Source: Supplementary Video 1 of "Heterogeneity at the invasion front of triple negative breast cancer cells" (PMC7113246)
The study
The authors culture human triple negative breast cancer cell lines and patient-derived xenograft cells as a three-dimensional mass ("tumoroid") in a fluidic device, follow the cultures by imaging, and compare different cell subpopulations from them.

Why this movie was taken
It is part of the basic description of how each cell line behaves in the device; this one shows SUM149, an inflammatory breast cancer line, with no drug or genetic treatment described. About 100,000 cells were injected into one fluidic channel, which was then sealed; the channel is surrounded by collagen gel, and growth medium is perfused through an adjacent channel. Phase images of the cell-bearing channel, single panel, grey scale; no fluorescent marker is described. Images were taken on days 0-11, 13-17, 19 and 21 and stacked into a time lapse (19 frames, mostly one day apart, with gaps late in the series). No clock or scale bar is seen in the supplied first and last frames.

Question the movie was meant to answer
How do the SUM149 cell mass and its border with the surrounding collagen change during long-term culture, and where are the cells over time?

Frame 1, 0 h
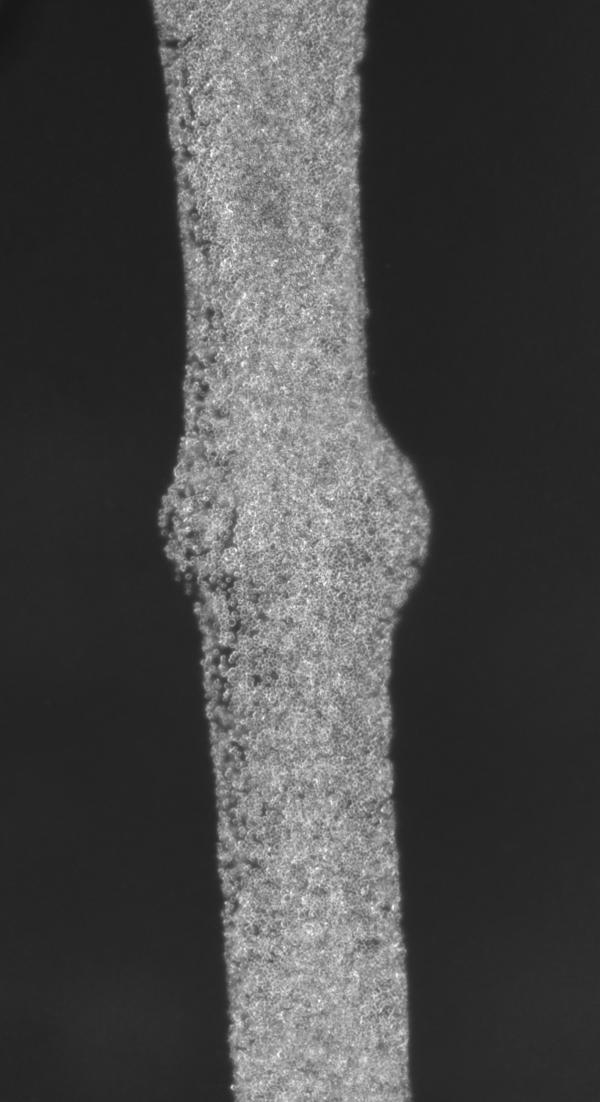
SUM149 cells, an inflammatory breast cancer line, have just been packed into a sealed channel walled by collagen gel, so they begin as a crowded suspension rather than a tissue. Most are still round, separate cells with bright rims, and none shows a spread or elongated shape. They fill the channel almost completely, but along one flank they are loosely packed, with cell-free gaps that probably reflect uneven settling during injection. The collagen contains no visible cells, so invasion has not begun. The smooth bulge partway along is filled with the same round cells; since no growth has had time to occur, it is probably a feature of the cast channel or gel pushed out by injection.

The sealed channel is not itself perfused. Oxygen and nutrients must reach the mass from the neighbouring channel through the collagen, by diffusion and perhaps by slow interstitial flow, which a closely similar device was described as producing (PMC5589910). Waste must leave through the gel too, so crowded cells far from the supply may become starved or hypoxic. SUM149 cells are known from other work to express E-cadherin and to assemble into cohesive, embolus-like clusters (PMC10070121). The culture will test whether they bind into a compact tumoroid, proliferate against the gel, or use integrins, contractility and proteases to enter it, singly or as cohesive groups.

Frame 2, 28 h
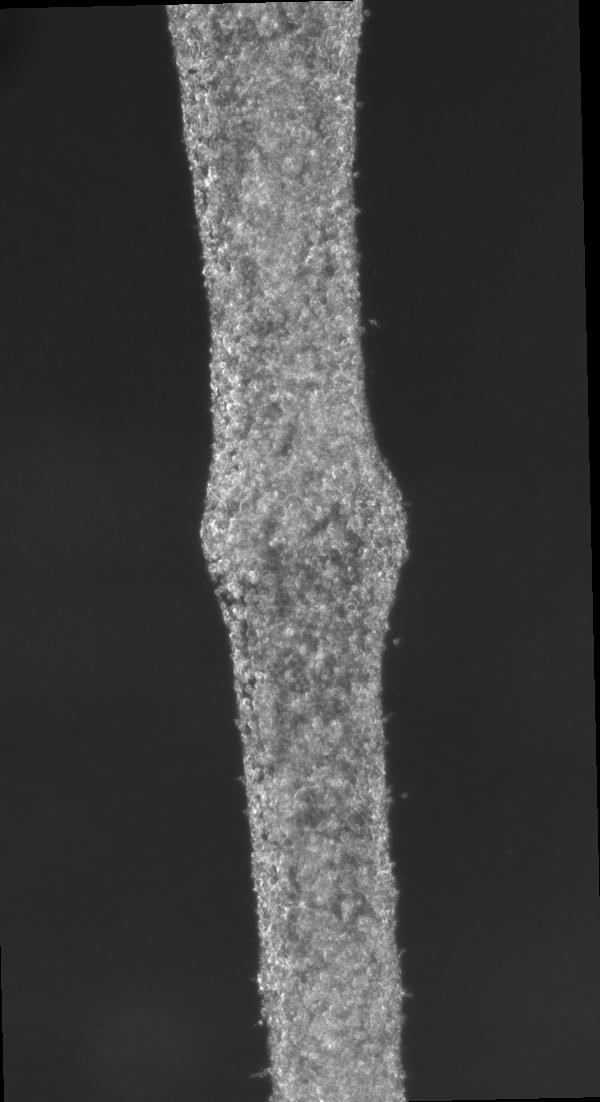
Over the first day, the SUM149 suspension has begun binding itself into a tissue. Individual round outlines are mostly lost, cells are grouped into a coarser, clumped texture, and many gaps along the loosely packed flank have closed. The mass has narrowed by about 13-20%, bulge included; closing of the gaps probably makes the loose flank contribute most, but realignment of the frames to the mass hides the true movement of each edge. Cell adhesion followed by actomyosin contraction would probably do this; simple settling or some cell loss could contribute. E-cadherin may not be essential, because MDA-MB-231 cells, which lack it (PMC10070121), also narrow by over a quarter on their first day in this device. Any proliferation has not yet outweighed this compaction. Because the clear gel wall cannot be seen, the cells may have pulled the collagen inward or partly detached from it.

The border is also becoming active: short, fine spikes now project into the collagen, and a few isolated bodies lie just outside. These are probably first protrusions and early single-cell entrants, though debris is possible for the isolated bodies. The dark interior patches could be clefts between aggregates or thickness differences, so they do not establish cell death.

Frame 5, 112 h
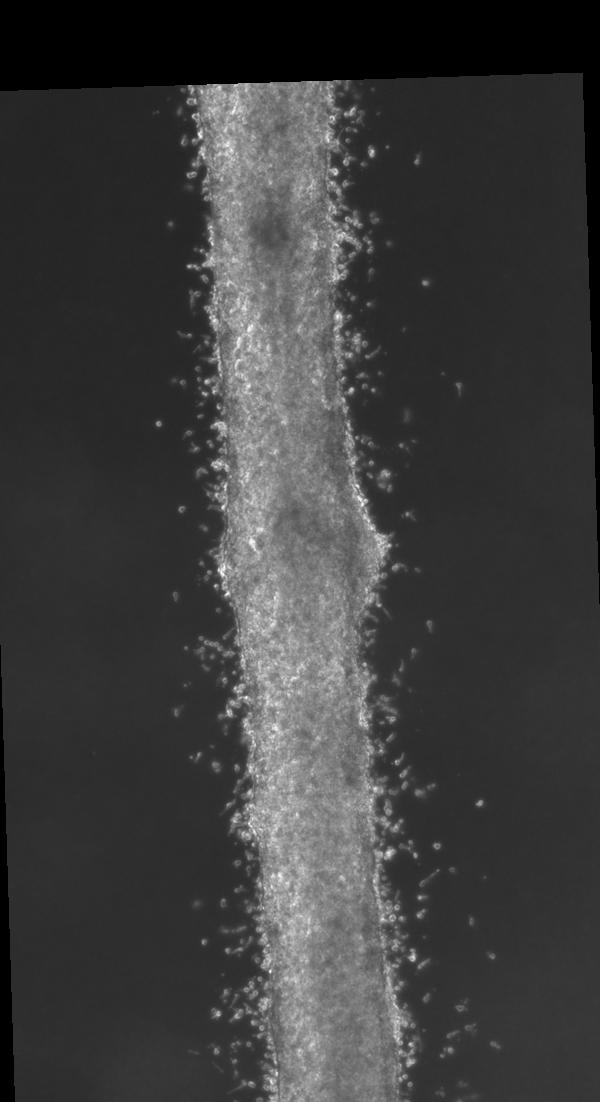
The SUM149 mass finishes most of its compaction and then sheds cells into the collagen. It narrows fastest up to about 56 h, more slowly to 84 h, then hardly at all, while its clumps and clefts merge into a finer, more even tissue. Because most narrowing precedes most escape, adhesion and contraction explain it better than cell exit. The later plateau could be a packing limit, or proliferation offsetting shrinkage.

Invasion accelerates as compaction ends. Sparse cells outside at 56 h become a fringe along both flanks by 112 h, with the farthest on the originally denser flank. Continued spread beyond a nearly stationary border argues for active entry, not just cells left behind by retraction, and makes the earlier isolated bodies more likely invaders than debris. Most are single or in small groups, some round, some elongated, so E-cadherin cohesion evidently does not hold every edge cell. Division in the gel may add to them. The new diffuse dark zones probably reflect thickness or density; necrosis is unproven.

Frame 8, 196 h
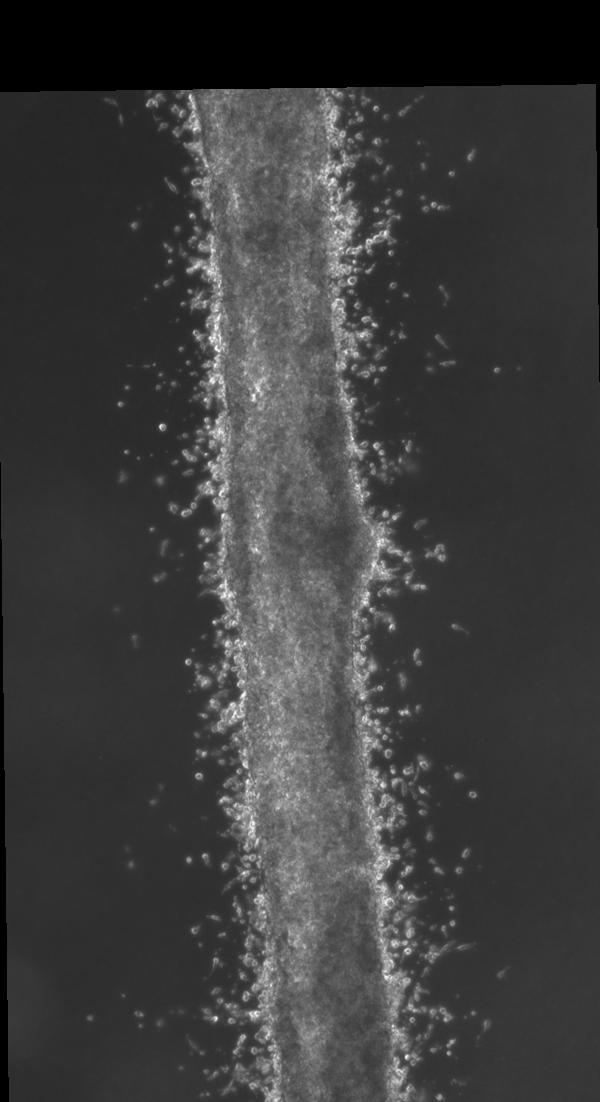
The SUM149 culture now changes mainly in the collagen: between 112 and 196 h the fringe thickens steadily into a nearly continuous, several-cell-deep band along both flanks, while the mass barely narrows. The originally loose flank has caught up, with scattered cells now as far out as those opposite. Most cells still stay near the border, so the fringe gains density more than reach. This fits continued escape plus division within the gel, the edge cells probably being best supplied with oxygen and nutrients, but daily frames cannot separate the two.

Round and elongated cells persist side by side, many in loose clusters, and no long multicellular strands form. Both rounded and protrusive single-cell migration are therefore plausible, although some round cells may be resting or dividing.

The interior loses its bright granularity and darkens unevenly, more along one flank. Tighter packing, greater thickness or declining cell health could explain this; phase contrast cannot show death.

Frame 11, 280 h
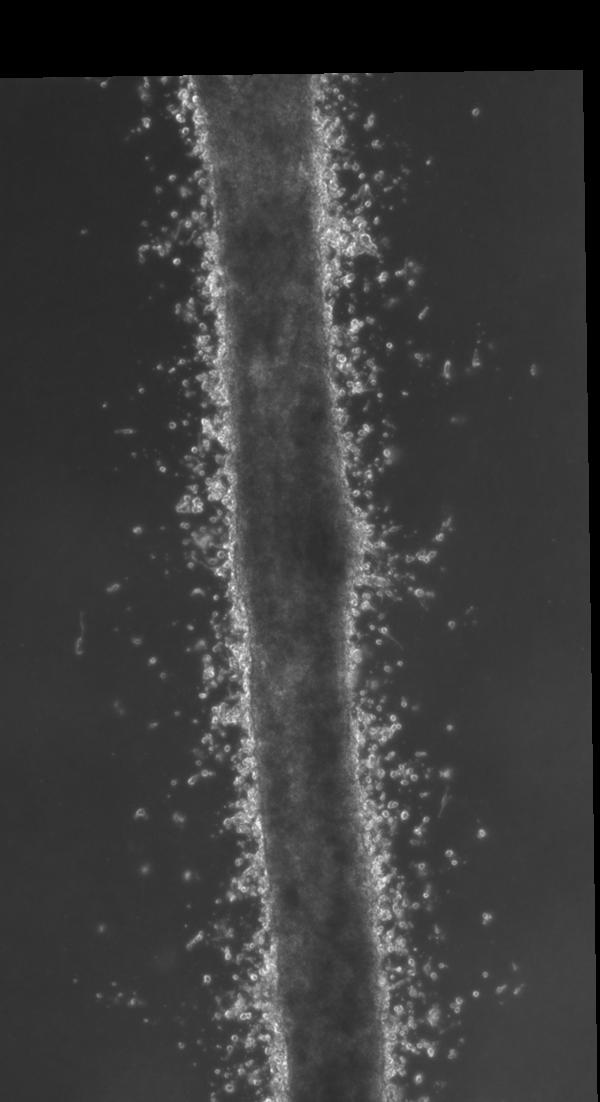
The SUM149 mass narrows again, by roughly 13-19% after 224 h, so the earlier plateau was not a final packing limit. The bulge shrinks most, mainly between 224 and 252 h, flattening toward the line of its flank. Renewed contraction or loss of interior cells could contribute. Export of cells into the collagen is a weaker explanation for that step, because the fringe hardly gains cells while the mass loses about a tenth of its width.

The core darkens over the same period, mostly in the 224-252 h step, when its granularity also roughly halves, while the border cells stay bright, so overall dimming does not explain it. Poor supply to the centre of a cohesive mass is a plausible cause, but tighter packing would also darken it, and phase contrast cannot show hypoxia or death.

Outside, the fringe becomes only slightly denser, its earlier rapid filling having slowed. Some cells sit in compact clusters, consistent with division in the gel or re-adhesion. Off the bulge, elongated cells and short files point outward, suggesting migration along collagen perhaps aligned by traction. A few cells lie farther out, but most remain near the border, so invasion is still mainly short-range.

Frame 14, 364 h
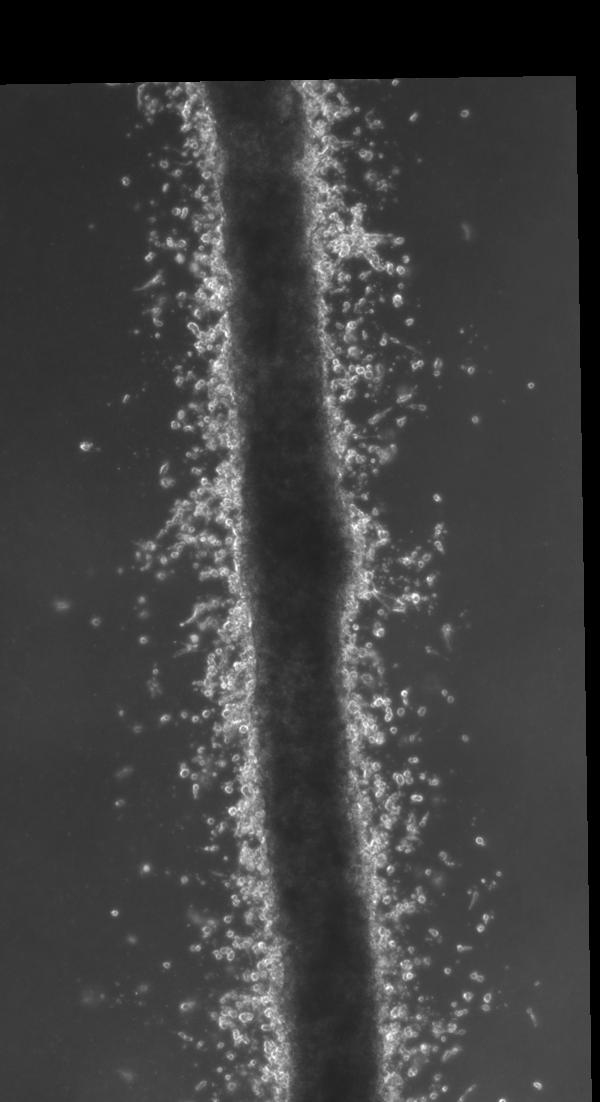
The SUM149 mass narrows by only about another 6-11%, all by 308 h, and then holds its width. Its core darkens in steps of similar size before and after that point: first while the mass narrows, then between 308 and 336 h, two days apart by the imaging schedule, when width does not change. By then the core transmits less light than the cell-free collagen and has lost much of its remaining granularity. Sideways compaction alone therefore does not explain the darkening. Thickening in depth, or deteriorating or dying cells in a poorly supplied centre, could; phase contrast cannot choose.

The collagen fringe thickens again, especially on the originally loose flank, where crowded cells opposite the bulge now form outward-pointing tongues. On the other flank, one border-adjacent cluster persists and enlarges into a compact, irregularly branched group. Its growth in place favours local division or re-adhesion, probably with matrix traction, over single-cell scattering alone. Short cohesive projections now accompany single-cell invasion. Many cells remain round, and spindle-shaped cells come and go, suggesting changing shape or movement out of focus. The sparse outer zone also gains cells, so reach extends modestly.

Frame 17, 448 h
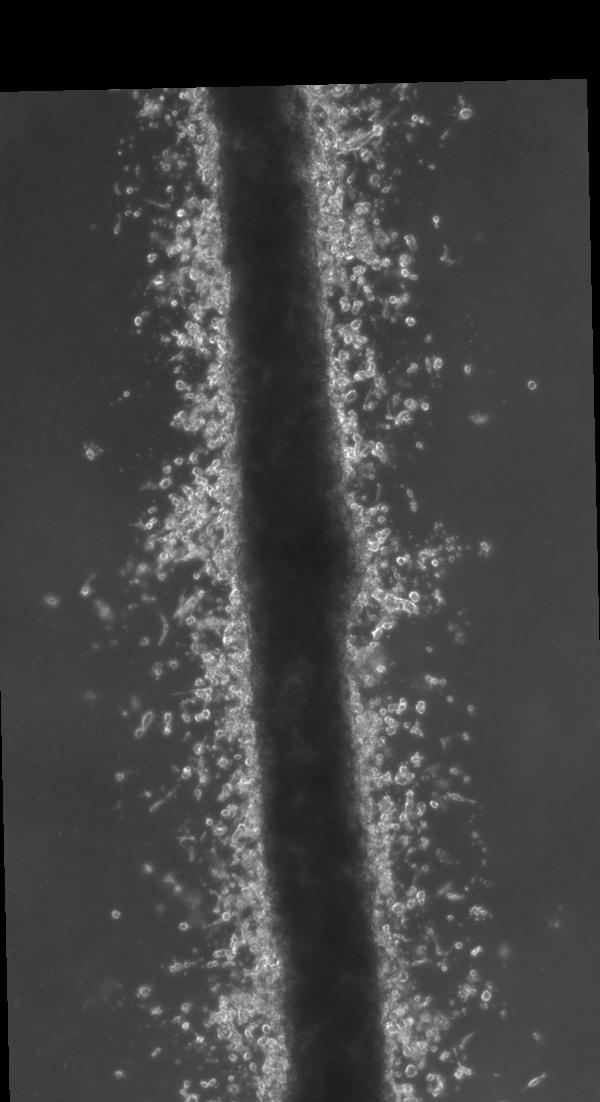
The SUM149 mass stops shrinking and then reverses: its dark core holds its width to about 420 h, then broadens by roughly a tenth by 448 h, bulge included, while the collagen fringe keeps filling in. Regrowth within the mass could do this, as could cells crowding above and below its edge until the margin turns opaque; a changed focal plane may add a little. Continued cell exit need not shrink the mass if division replaces the cells, and division within the fringe could also add cells there. The core loses its last faint granularity along most of its length. Because it darkens while broadening, further sideways compaction cannot be the cause; changes in depth or declining cell health remain possible.

Gaps in the fringe close, and the tongue opposite the bulge becomes a crowded, compact group. The branched cluster on the other flank loses its outline among denser neighbours, probably through spreading, engulfment or loss of focus. Several distant round cells remain almost exactly in place throughout, so some invaders are resident or arrested. Paired and elongated cells suggest division, adhesion or migration elsewhere. One formerly round outlier becomes lumpy, consistent with division or with blebbing and death.

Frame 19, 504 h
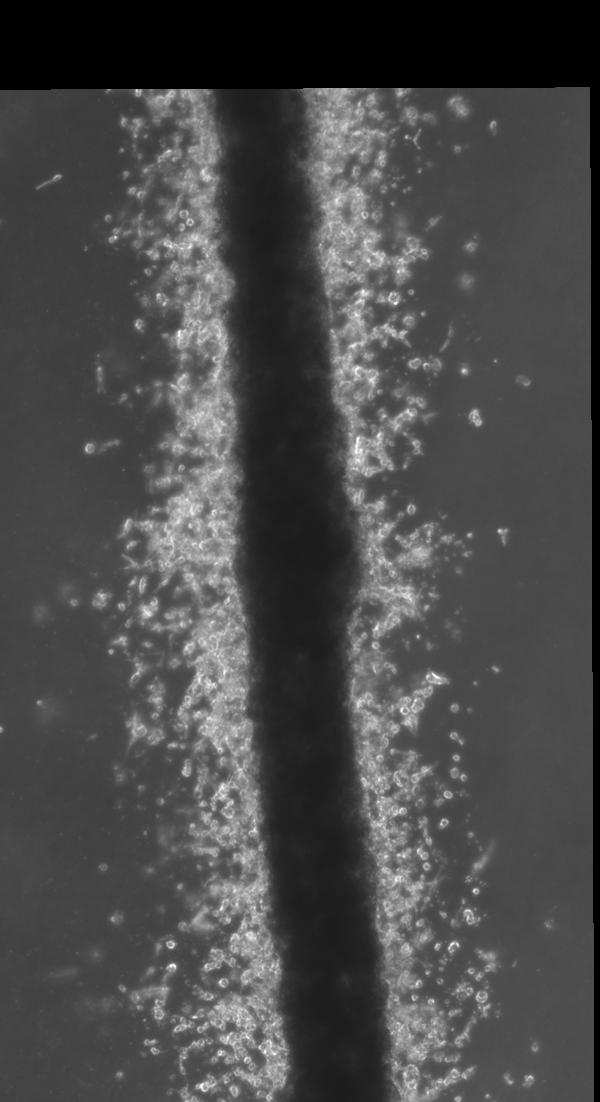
The SUM149 culture ends as a dark core, blocking more light than ever, inside an increasingly continuous collagen-invading layer. The core broadens by about another 7%, bulge included, so regrowth or a thickening, opaque margin now outweighs any remaining contraction. Gaps close on both flanks, and cell outlines merge near the core as crowded cells overlap in depth. Below the bulge on the originally loose flank, the dense zone also pushes outward, so the invasive front advances locally as well as filling in. Division in the better-supplied gel, with continued escape, probably sustains this; the last imaging gaps were about two days each, so apparent acceleration may be misleading.

Near the opposite flank, cells form a short file ending in an elongated tip, suggesting cohesive migration beside single-cell spread. The lumpy outlier noted earlier is now a round body beside an elongated partner or process, making death less likely than division or protrusion. Another distant round cell becomes paired in place, also consistent with division. Most cells still remain close to the border. The uniformly dark core leaves its viability unresolved.

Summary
SUM149 cells begin as a packed suspension of round cells in a sealed, collagen-walled channel fed through the gel, and become a compact mass that seeds the gel. (Labels are evenly spaced; by the imaging schedule, 112, 280, 364 and 504 h are days 4, 10, 14 and 21.) By 28 h the cells clump and the mass narrows, probably through adhesion and contraction. By 112 h, when early narrowing has nearly stopped, the mass has lost about 30% of its width and scattered cells line both flanks. Invasion then dominates: by 196 h the fringe is several cells deep. Narrowing resumes after 224 h and leaves the mass at roughly half its starting width by 308 h. It holds there until about 420 h, after which the dark core broadens by 10-20% by 504 h. The core darkens throughout, fastest from 224 to 336 h, when it becomes darker than the cell-free collagen. At 504 h dense cell layers, each about three-quarters as wide as the core, flank it, probably built by continued escape plus division in the gel.

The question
The movie answers the question clearly for border and cell position, and partly for mechanism. At 0 h all visible cells lie in the channel. By 112 h the mass has narrowed and single cells and small groups occupy the collagen on both sides. At 280 and 364 h the mass is narrower still, and by 364 h the fringe is denser, with clusters and outward tongues. At 504 h a nearly continuous invaded layer surrounds a dark, slightly rebroadened core, with only sparse cells beyond. The mass therefore contracts in two phases while its cells spread outward, then stops contracting. The frames cannot show core viability, separate division from migration, or reveal whether the collagen wall follows the retracting mass.

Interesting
First, core darkening does not simply follow compaction. The largest step, 224-252 h, comes with narrowing, but darkening continues from 308 to 336 h (days 11-13) at constant width, and on to 504 h while the core broadens. This could mean thickening, or hypoxia and death in a poorly supplied centre. I am sure of the darkening, unsure of the cause. Viability and hypoxia dyes, sections and depth imaging would test it, and would show whether the late broadening is regrowth or an opaque margin.

Second, after 280 h the dense layer nearly doubles in depth while the outer range extends less, especially on the originally denser flank, and several distant round cells stay put over days. Growth near the border, with arrested outliers, could explain this. I am moderately confident; nuclear-labelled tracking with EdU or a cell-cycle reporter would separate division, migration and arrest.

Third, the bulge loses more width than the straight channel, going from about 40% wider to about 20% wider by 364 h. Contractile, tissue-scale tension could smooth it, though local cell exit could contribute. MDA-MB-231 cells, which lack E-cadherin (PMC10070121), also narrow and smooth a bulge in this device, so the process may not need E-cadherin. The partial flattening is clear, the cause tentative. Beads in the collagen would show gel deformation; myosin inhibition should reduce flattening if tension drives it, and E-cadherin blockade would show whether SUM149 depends on it.

